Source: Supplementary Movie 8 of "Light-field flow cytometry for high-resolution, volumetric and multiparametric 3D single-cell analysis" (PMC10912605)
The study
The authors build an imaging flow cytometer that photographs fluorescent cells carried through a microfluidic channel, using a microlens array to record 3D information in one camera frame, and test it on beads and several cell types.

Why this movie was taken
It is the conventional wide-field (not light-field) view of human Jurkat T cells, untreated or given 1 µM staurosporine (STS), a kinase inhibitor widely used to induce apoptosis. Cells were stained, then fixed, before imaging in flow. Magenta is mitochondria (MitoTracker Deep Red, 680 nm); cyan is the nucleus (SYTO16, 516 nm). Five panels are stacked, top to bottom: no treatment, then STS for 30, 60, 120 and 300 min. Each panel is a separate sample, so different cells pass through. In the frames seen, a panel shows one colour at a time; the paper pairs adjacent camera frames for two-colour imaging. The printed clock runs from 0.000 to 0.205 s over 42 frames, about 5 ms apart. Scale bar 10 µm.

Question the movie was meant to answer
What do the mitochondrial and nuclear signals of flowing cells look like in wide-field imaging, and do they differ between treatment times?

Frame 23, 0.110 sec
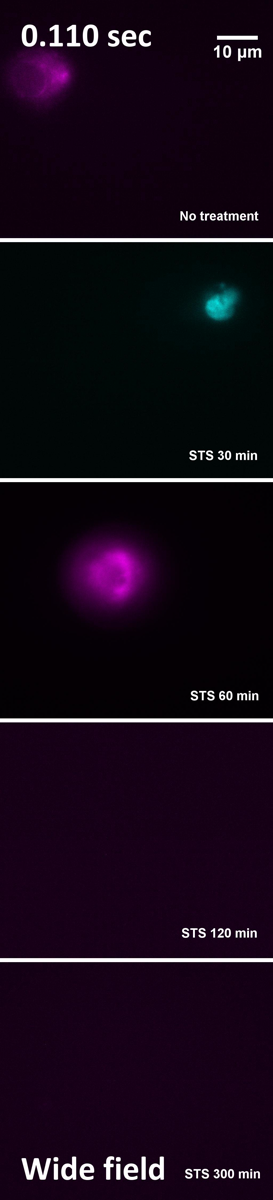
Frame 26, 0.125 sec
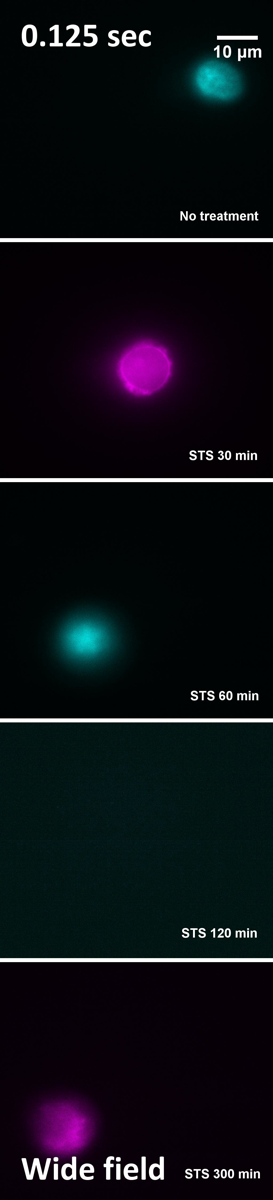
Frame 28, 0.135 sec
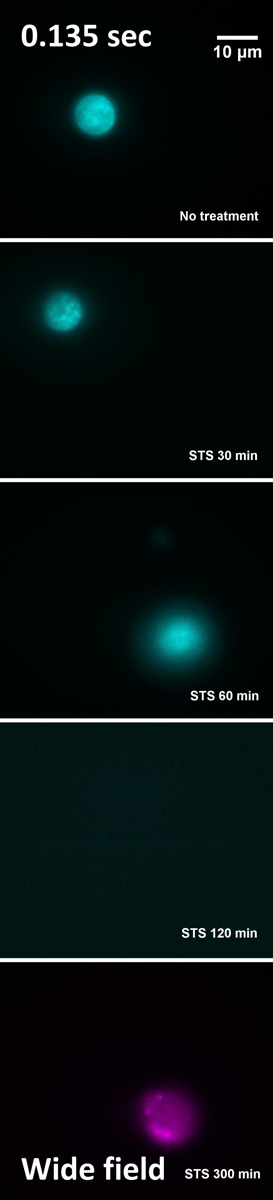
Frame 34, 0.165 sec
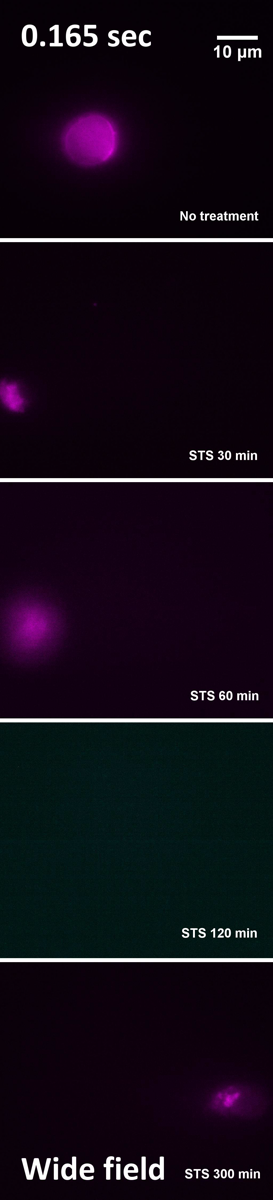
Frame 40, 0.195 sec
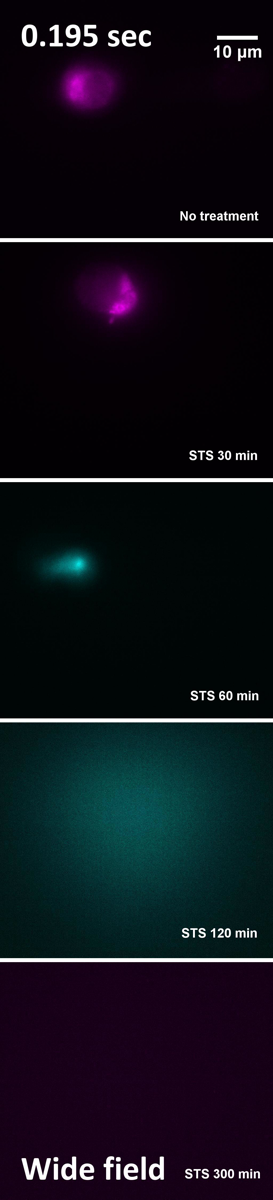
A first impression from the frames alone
Chromatin gathered into a thin chevron, with the bright mitochondrial clump apparently on its concave side. Seen: SYTO16 forms a thin bent band about 7-8 µm long (frame 31). It reappears as a curve with a dimmer area inside it (frame 33), with the apex facing downstream both times. The MitoTracker view between them has one bright clump toward the trailing side of a longer, dimmer profile. Interpolating the flow places that clump behind the band, on its open side. Known: early apoptotic chromatin can condense as crescents against the nuclear envelope. Inference: this may be that stage, with surviving mitochondria opposite or indenting the nucleus. A second reading, not raised in the notes, is mitosis: a bent metaphase plate or a prometaphase ring seen obliquely, with mitochondria excluded from the chromatin. The pattern appears in one cell only.

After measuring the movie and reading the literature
Bent chromatin band in one T cell
In the five-hour drug sample, one T cell carries its DNA as a thin bent band at one end of the cell with its brightest mitochondria towards the other end; this looks like the textbook chromatin crescent of early apoptosis, but it was caught once and no test of the cause was possible.

What caused this shape could not be tested: the cell has no caspase, lamin or phospho-histone stain and no 3D view. What follows about cause is inference from one cell.

A Jurkat cell exposed to staurosporine for five hours crosses the field in four successive frames, and its DNA is not a ball. SYTO16 shows a bent band spanning 7.3-7.6 µm, with arms about 2 µm thick meeting at 103-110°. It appears twice in the same orientation. Both dyes move by the same 120 pixels over ten milliseconds, so the mitochondrial frame between can be placed securely. Saturation and duplicated images do not explain it.

The band lies at the leading edge of the MitoTracker profile. The brightest mitochondrial clump is near the opposite end, about 6.7 µm away and 4.5 µm behind the bend's opening. It is on the open side, but nothing shows it pressing into the nucleus. Diffuse MitoTracker signal also runs through the band's position.

Frame 31 is the only band-shaped object among 86 detections. Its solidity is 0.65; none of 21 untreated detections falls below 0.93. One 120 min object is lower still, but is a cluster of round fragments. In frame 33 the arms are unequal and the mask breaks, so shape is best measured once.

The best reading is the crescent of early apoptosis, about 0.65 likely. Such crescents, preceding round fragments, are described in another T-leukaemia line, and a strictly peripheral stage was filmed in HeLa. Against it, the V is sharp and no envelope is resolved. Mitosis is disfavoured by the eccentric position and by a SYTO16 total below the panel median, but several untreated frames are as low and the two frames of this cell differ by about 30%. A folded nucleus remains possible; cup-like nuclei are real in leukaemic blasts.

The mitochondrial half loses its interest against controls. The offset is 0.42 of the half-length in frame 32, but untreated cells reach 0.48 (1 of 12 higher), and frame 34 gives 0.07 because its mask misses the dim half. Opposition to the band may be coincidence.

None of five light-field movies gave a clear repeat, but untreated renders show bright arcs too, so they neither confirm nor refute it. The paper reports condensation and fragmentation; Figure 5 and the passages read show no crescent. Supplementary Figures 10-12 were not supplied. This is a clean image of one probable textbook stage, not a new phenomenon.

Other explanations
Mitosis (bent metaphase plate, oblique prometaphase ring), about 0.14. For: length and thickness suit a plate; the bright mitochondria lie away from it. Against: eccentric band; illumination-corrected SYTO16 total about 34,000 and 45,000 (frames 31, 33) against a median of about 65,000 for the nine other 300 min frames, where a mitotic cell should not be low. This test is weak: the two frames of the same cell already differ by about 30%, at least six of 17 untreated frames also lie at or below 50,000, the video is display-scaled, the dye also binds RNA, and condensation and focus alter signal. Phospho-H3 would decide it; not available. Established knowledge: micromolar STS hinders mitotic entry.
Intact nucleus folded, cupped or seen edge-on, about 0.15. For: cup-like nuclei exist in leukaemic blasts; single projection; faint cyan behind the band. Against: 0 of 21 untreated detections is concave; the band is unusually thin.
Fragments in chance alignment or a damaged cell, about 0.05. The arms separate in frame 33 at half-maximum, but frame 31 joins them.
Optical, blur or splice artefact, about 0.01. Same shape at two positions, different shape in the other colour, matching displacements. The 100 µs exposure is stated for the HeLa run; if the same here, blur is about 0.3 µm.

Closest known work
Nearest: PMC9268620 (opened). CEM-SS T-lymphoblastic cells; early apoptotic chromatin forms crescents at the nuclear membrane, later round masses, mitochondria preserved. Same: T-leukaemia line and crescent. Differs: other compounds, stained smears and electron microscopy, no chromatin-mitochondria axis. Left as new: one two-colour in-flow example under STS, with the brightest mitochondria at the other end; the latter is within the untreated range.
PMC4807926 (opened): HeLa H2B-GFP, actinomycin D; strictly peripheral chromatin at stage 3, then round clumps. Differs: cell, drug; mitochondria are depolarised by then.
PMC12222964 (opened): cup-like nuclei in leukaemic blasts in flow; supports the folded-nucleus rival.
PMC2713420 (opened): caspase-3-dependent nuclear events; passages seen did not describe crescents.
PMC10912605 (source, opened): fragmentation, and mitochondria among micronuclei.

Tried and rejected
Searching light-field renders for crescents: untreated renders show bright arcs too. Raw SYTO16 brightness: frames appear display-scaled and the same cell changes several-fold across the field; replaced with a background-normalised, Gaussian illumination-corrected estimate (fit rms 0.19 log units, 18 pairs listed, 17 fitted), weak evidence only; the 30 min panel failed the filter and gave no values. Solidity of frame 33: mask breaks. Mitochondrial polarity as an apoptosis marker: an untreated cell exceeds it, and frame 34 of the same cell gives 0.07; two 300 min frames gave no valid value. First registration script failed on a library argument, rerun as a check.

